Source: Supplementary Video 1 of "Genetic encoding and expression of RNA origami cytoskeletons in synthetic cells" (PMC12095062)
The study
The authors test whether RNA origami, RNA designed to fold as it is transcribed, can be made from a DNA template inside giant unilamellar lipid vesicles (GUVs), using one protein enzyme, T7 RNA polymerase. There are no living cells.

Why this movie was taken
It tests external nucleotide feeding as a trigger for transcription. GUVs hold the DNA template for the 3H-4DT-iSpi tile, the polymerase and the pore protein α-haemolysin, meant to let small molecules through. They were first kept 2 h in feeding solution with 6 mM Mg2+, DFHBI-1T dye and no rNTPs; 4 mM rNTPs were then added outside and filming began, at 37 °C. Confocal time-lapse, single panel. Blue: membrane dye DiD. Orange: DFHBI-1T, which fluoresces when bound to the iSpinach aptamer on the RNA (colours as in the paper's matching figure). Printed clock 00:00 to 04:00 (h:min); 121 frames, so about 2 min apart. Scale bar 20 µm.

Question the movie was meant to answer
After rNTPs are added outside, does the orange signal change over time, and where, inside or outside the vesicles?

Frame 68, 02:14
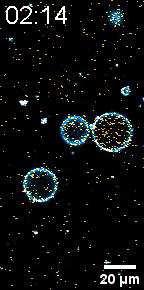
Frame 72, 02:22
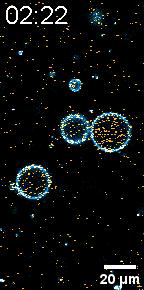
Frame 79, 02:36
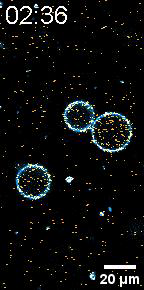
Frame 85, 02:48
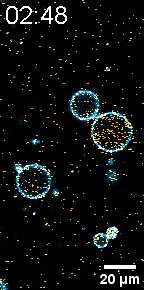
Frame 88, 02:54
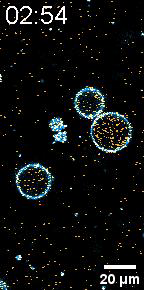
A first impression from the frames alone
Three vesicles in one feeding solution give high, intermediate and near-zero product. Frames: the larger lumen fills with specks, the 21 µm vesicle stays intermediate with only a slight gain, and the companion stays almost empty (for example 03:04) even when its rim is thin and crisp. They share temperature, dye and rNTPs. Inference: pore insertion, template or polymerase loading, or number of bilayers differs between vesicles. Because a fed reaction needs every component, yield could be all-or-none in some vesicles and graded in others.

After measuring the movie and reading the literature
Neighbouring vesicles make very different amounts of RNA
In one shared bath of building blocks, one artificial cell steadily filled with RNA, a second gained a little and a third gained none that could be detected; in a second film eleven vesicles made RNA and one did not.

What is missing comes first. No movie labels a pore, template or polymerase, and there is no z-stack of this field, so the cause cannot be tested here. What can be tested is whether neighbouring vesicles really differ.

They do. Over frames 64-121 the larger vesicle gained 0.042 of its lumen area in orange pixels per hour, the later-arriving one 0.012 and the companion lost 0.016. Late levels were 0.203, 0.087 and 0.047, with 0.014 outside. Equal-sized cores and frames matched for rim sharpness keep that order. The companion is not empty: it ends near the level at which the larger vesicle began, so it shows no detectable gain. Its early brightness was largely out-of-focus membrane, fading as its rim sharpened. The later vesicle's small gain is less secure, since its apparent radius rose too.

In Video 4, 11 of 12 tracked vesicles filled, ending 2.5-fold apart after background subtraction, and one sharply focused vesicle stayed within error of background from frame 34 on. In Video 3 all four tracked vesicles carry signal, but two of nearly equal size end at 0.036 and 0.082, and the weaker one's slope cannot be told from zero. Altogether 2 of 19 vesicles clearly show no gain.

Some results speak against a neat story. The no-gain vesicle is the smallest measured in both movies. Size does not predict yield among the 11 producers of Video 4, but leans the other way among four in Video 3. Control vesicles without nucleotides also differ in orange rim signal (Fig. S28), so levels alone are not product. And the intermediate vesicles leave no clean gap between silent and working classes.

The reader's list of causes is sensible, and the paper itself offers stochastic encapsulation of polymerase, template or nanopores. I add one inference: at the stated concentrations a vesicle should hold tens of thousands of templates, so counting noise in evenly loaded vesicles would not silence one. Uneven loading, lost contents, inactive enzyme, extra bilayers or failed pores remain.

The paper pools six vesicles with wide bars (Fig. 2h) and gives no individual traces. Order-of-magnitude differences between vesicles of a batch, without strong size dependence, are already published (PMC10367129), as are non-reacting vesicles (PMC6003926). This is an ordinary new case. A labelled template inside, and a small impermeant dye added outside after filming, would show whether silent vesicles are sealed or badly loaded.

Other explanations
1. Focus or out-of-focus membrane. Companion haze fell 31.7 to 18.0 as its rim sharpened, so this explains its decline but not its rank at matched rim width. Against my reading: apparent radii all rise (17.6 to 19.4, 12.1 to 14.0, 15.8 to 16.5 px), so focus drifts or vesicles swell, and no z-stack can decide. As full cause about 0.07.
2. Size. Order follows size in the main movie, and the no-gain vesicle is the smallest measured in both movies (17.5 and 20 µm). In Video 4 size does not predict yield among the 11 producers (rho -0.19, p 0.57), but in Video 3 it leans the other way (rho 0.8, n = 4, p 0.2). A size threshold is not excluded. About 0.15.
3. Dye access or bleaching. Same field and exposures; larger vesicle and background do not fall. Dye entry per vesicle was not measured. About 0.05.
4. Noise: rejected.
5. Late arrival. The later-arriving vesicle's first two hours and the silent Video 4 vesicle's first hour (tracked from frame 34) are unseen; sharing the same bath makes this an unlikely cause.
Ranks 1-3 overlap and need not add to one with the main reading.

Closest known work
PMC10367129 (opened, passages), nearest: expression in liposomes spans an order of magnitude with no strong size correlation, and it says confocal work showed the same. Same: unequal yield within one batch. Differs: protein expression, large populations, components sealed in rather than fed through haemolysin.
PMC12095062 (source, opened): names stochastic loading and shows pooled s.d.
PMC6003926 (opened, passages): only up to 64% of GUVs over 10 µm reacted in RT-PCR, with stochastic template capture at low copy number. Same: a non-reacting fraction. Differs: few templates, no feeding.
PMC10838264 (opened, passages): DFHBI-1T aptamer transcription in 5-20 µm vesicles across lipid compositions; not pore-fed.
Left as new: only per-vesicle traces for this system, with no-gain vesicles beside producers.

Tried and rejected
Pure-hue orange counts gave the same order but are distorted by chroma compression. The raw size-yield correlations of a check (0.58, 0.75) include false rings in gaps between vesicles and are replaced by a check. A vesicle under the clock in Video 3 was dropped. Regression on haze did not reveal a hidden gain in the companion. Within late frames the companion's level does not follow rim width (rho 0.11, p 0.48), so the focus correction rests on the whole track.

